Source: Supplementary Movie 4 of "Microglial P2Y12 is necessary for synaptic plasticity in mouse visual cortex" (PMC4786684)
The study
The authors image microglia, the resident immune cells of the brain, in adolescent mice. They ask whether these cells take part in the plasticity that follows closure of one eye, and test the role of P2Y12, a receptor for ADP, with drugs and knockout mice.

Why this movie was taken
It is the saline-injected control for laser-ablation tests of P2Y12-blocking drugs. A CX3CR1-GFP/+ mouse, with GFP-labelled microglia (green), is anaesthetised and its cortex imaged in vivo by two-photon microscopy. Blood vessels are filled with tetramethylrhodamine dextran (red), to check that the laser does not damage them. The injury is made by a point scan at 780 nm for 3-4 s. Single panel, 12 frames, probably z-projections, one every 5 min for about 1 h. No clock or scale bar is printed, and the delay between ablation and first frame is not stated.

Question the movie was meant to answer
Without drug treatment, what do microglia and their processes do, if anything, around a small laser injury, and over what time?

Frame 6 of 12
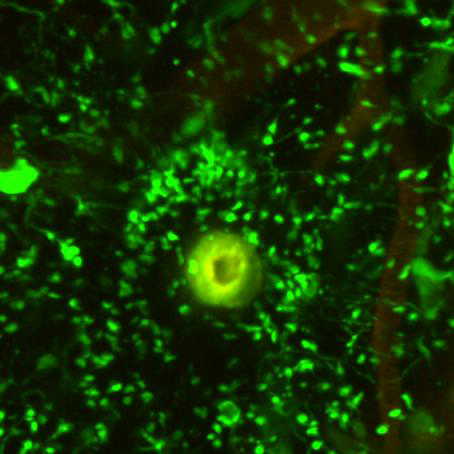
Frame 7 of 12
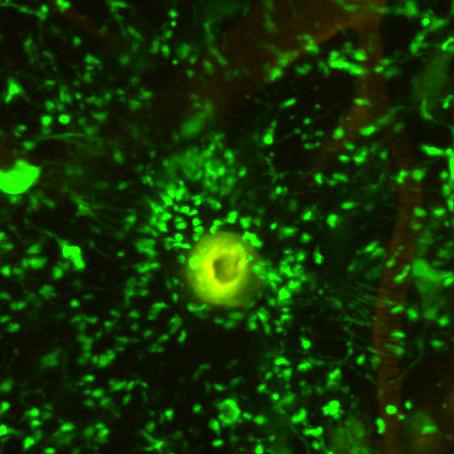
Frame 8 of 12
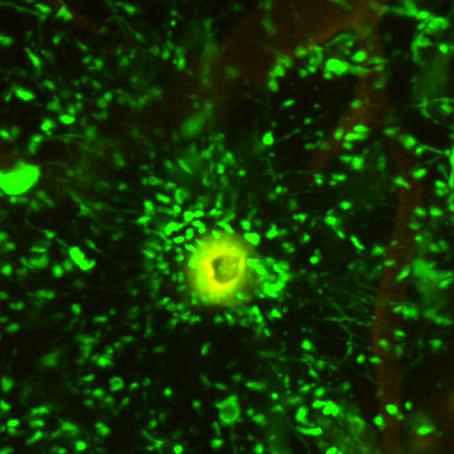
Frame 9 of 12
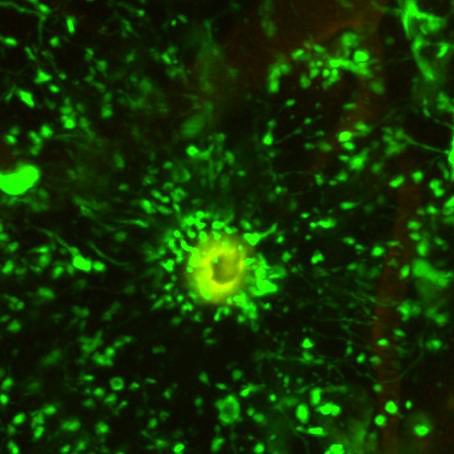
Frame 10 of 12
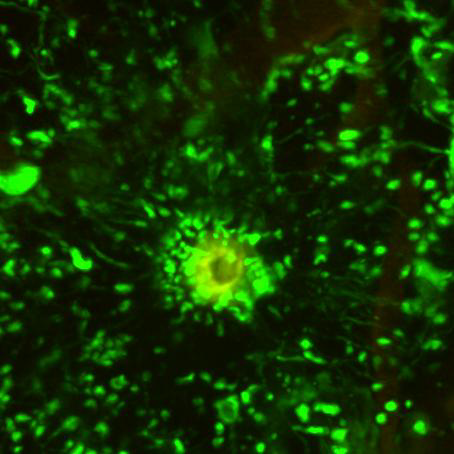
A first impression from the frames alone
A second, vessel-associated gathering of microglial endings that does not join the wound collar. Seen: after a process from beyond the upper vessel stretches across it (frames 2-5), many endings build up along the vessel's wound-facing margin, mostly from frame 6. They persist to frame 12 as a dense patch, with sparse, dark tissue between patch and collar. Known: P2Y12 steers processes toward ADP, and vessels and astrocyte endfeet can also release purines. Inference: the vessel wall or endfeet may be a second, delayed attractant source, or the vessel may be a waypoint where processes of cells beyond it are held up. That the patch grows in place while collar advance slows makes simple transit less likely. A slow change in depth that brings existing endings into view is the main alternative.

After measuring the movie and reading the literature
Late microglial cluster beside a vessel fork
About half an hour after a tiny laser wound in mouse cortex, one late cluster of microglial endings built up in the fork of a vessel some 105 micrometres away and spread slowly towards the wound; similar late clusters formed away from visible vessels, so this movie does not show that the vessel attracts them.

After a pinpoint laser wound, microglia send out processes whose swollen tips close in as a ring. Here the ring moves from about 150 to about 50 px from the wound over frames 3-7, then becomes a collar. The first reader noticed a second gathering in the fork of the upper vessel and proposed the vessel as a delayed attractant.

The gathering is real, in one fork of one animal. Bright cover in the fork rises from under 0.09 (frames 1-5) to 0.41 (frame 12), endings from about 5 to 16, and the tissue between fork and collar empties. It is this movie's largest off-wound gain. Vessel dye fades and vessel parts shift unevenly, so depth change contributes to an unknown degree; some spots in the gap hold position and others dim, and the patch assembles over successive frames. Only raw stacks could settle this.

The vessel interpretation is not supported, though not refuted. The central part does not simply grow in place: over frames 8-12 its centroid moves 10 px and its front 20 px wound-ward, with perhaps 2 px from image shift. But the zone next to the vessel does not empty and the left arm does not clearly advance, so this is spread, not proven transit. Vessel margins are mixed: 5 of 6 upper and 5 of 8 right segments gained, while 3 of 8 lost endings; without the patch, tissue within 10 px of vessels gained less than tissue 30-45 px away. Late clusters also form away from visible vessels: at (413,315) here, in the ticagrelor movie, where no vessel dye is seen, and once in the P2Y12 knockout. Those windows were chosen after looking, and no unablated movie was measured, so wound dependence is untested.

The best account is a late, slower response of outer cells whose tips bunch as they extend; one process was seen bridging the vessel, and the rest of the parentage is inferred. A local target, depth change, or a vessel acting as waypoint or attractant all remain possible.

The paper prints what looks like this field at 30 min (Fig. 4b), unremarked, and its measure stops at about 80 um. Near-to-far recruitment is known after vessel occlusion (PMC9391347), ring advance after photodamage (PMC6513965), and vessel-associated ATP attracting cell bodies (PMC8421455); one study saw no directed response in farther cells (PMC4424843). What is left as new is one late patch at one fork, so interest is low.

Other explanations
1. Vessel wall or endfeet as a delayed attractant (about 12%). For: position in the fork, 5 of 6 upper-margin segments gained, a second group at the lower fork (147,368), no emptying beside the vessel. Against: 3 of 8 right-vessel segments lost endings; outside the patch box change within 10 px of vessel is +0.015, negative at 10-30 px and +0.046 at 30-45 px; off-vessel clusters. Not tested: no sensor or endfoot label. 2. Local non-vascular target or tip bunching (about 15%). For: clusters away from visible vessels, including one in P2Y12 KO at (200,430), 0.03 to 0.48. Against: wound-ward spread of the main patch. 3. Depth change bringing existing endings into view (about 15% as main cause; likely a contributor). For: vessel fading and uneven shifts, several gap peaks dim. Against: patch assembles over successive frames, other gap peaks stay put. Raw stacks would decide. 4. Vessel as a waypoint or barrier (about 8%; compatible with the best account). For: bunching at the fork and slow spread. Against: groups form off-vessel. 5. Vessel leak or laser damage (unlikely): no red haze, red falls; slow leakage of undyed molecules is untested.

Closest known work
Nearest: PMC9391347 (passages opened). After single-vessel occlusion, microglia respond in sequence from near to far (100, 130, 250, 350 min for cells 2-5). Same: later response of farther cells. Differs: the vessel is the injury and it takes hours. PMC6513965 (passages opened): photodamage response as one ring approaching at constant velocity, about 1.2-2.5 um/min; passages read describe no second patch. PMC4424843 (passages opened): farther cells showed no directed response, which counts against my reading. PMC8421455 (passages opened): vessel-associated ATP via PANX1-P2RY12 attracts microglial cell bodies to capillaries; both cell classes send processes to a laser injury. It makes a vessel source plausible. PMC7769883: found in search, not opened. Microglial closure of leaky vessels and process convergence: recalled leads; checks did not return those papers. Left as new: only the single late patch at one fork.

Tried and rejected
General vessel affinity (mixed: 5 of 6 upper and 5 of 8 right segments gained, but not above tissue 30-45 px away once the patch is removed). Depth change as sole cause (not excluded, judged less likely). Pure growth in place and pure transit (neither fits alone: central part spreads, near-vessel zone stays, left arm stays). Dye leakage (no red rise). A check failed on a formatting error; rerun as a check. Limits: vessel mask comes from a compressed red channel with green bleed; all cluster windows are post hoc; no unablated movie was measured.

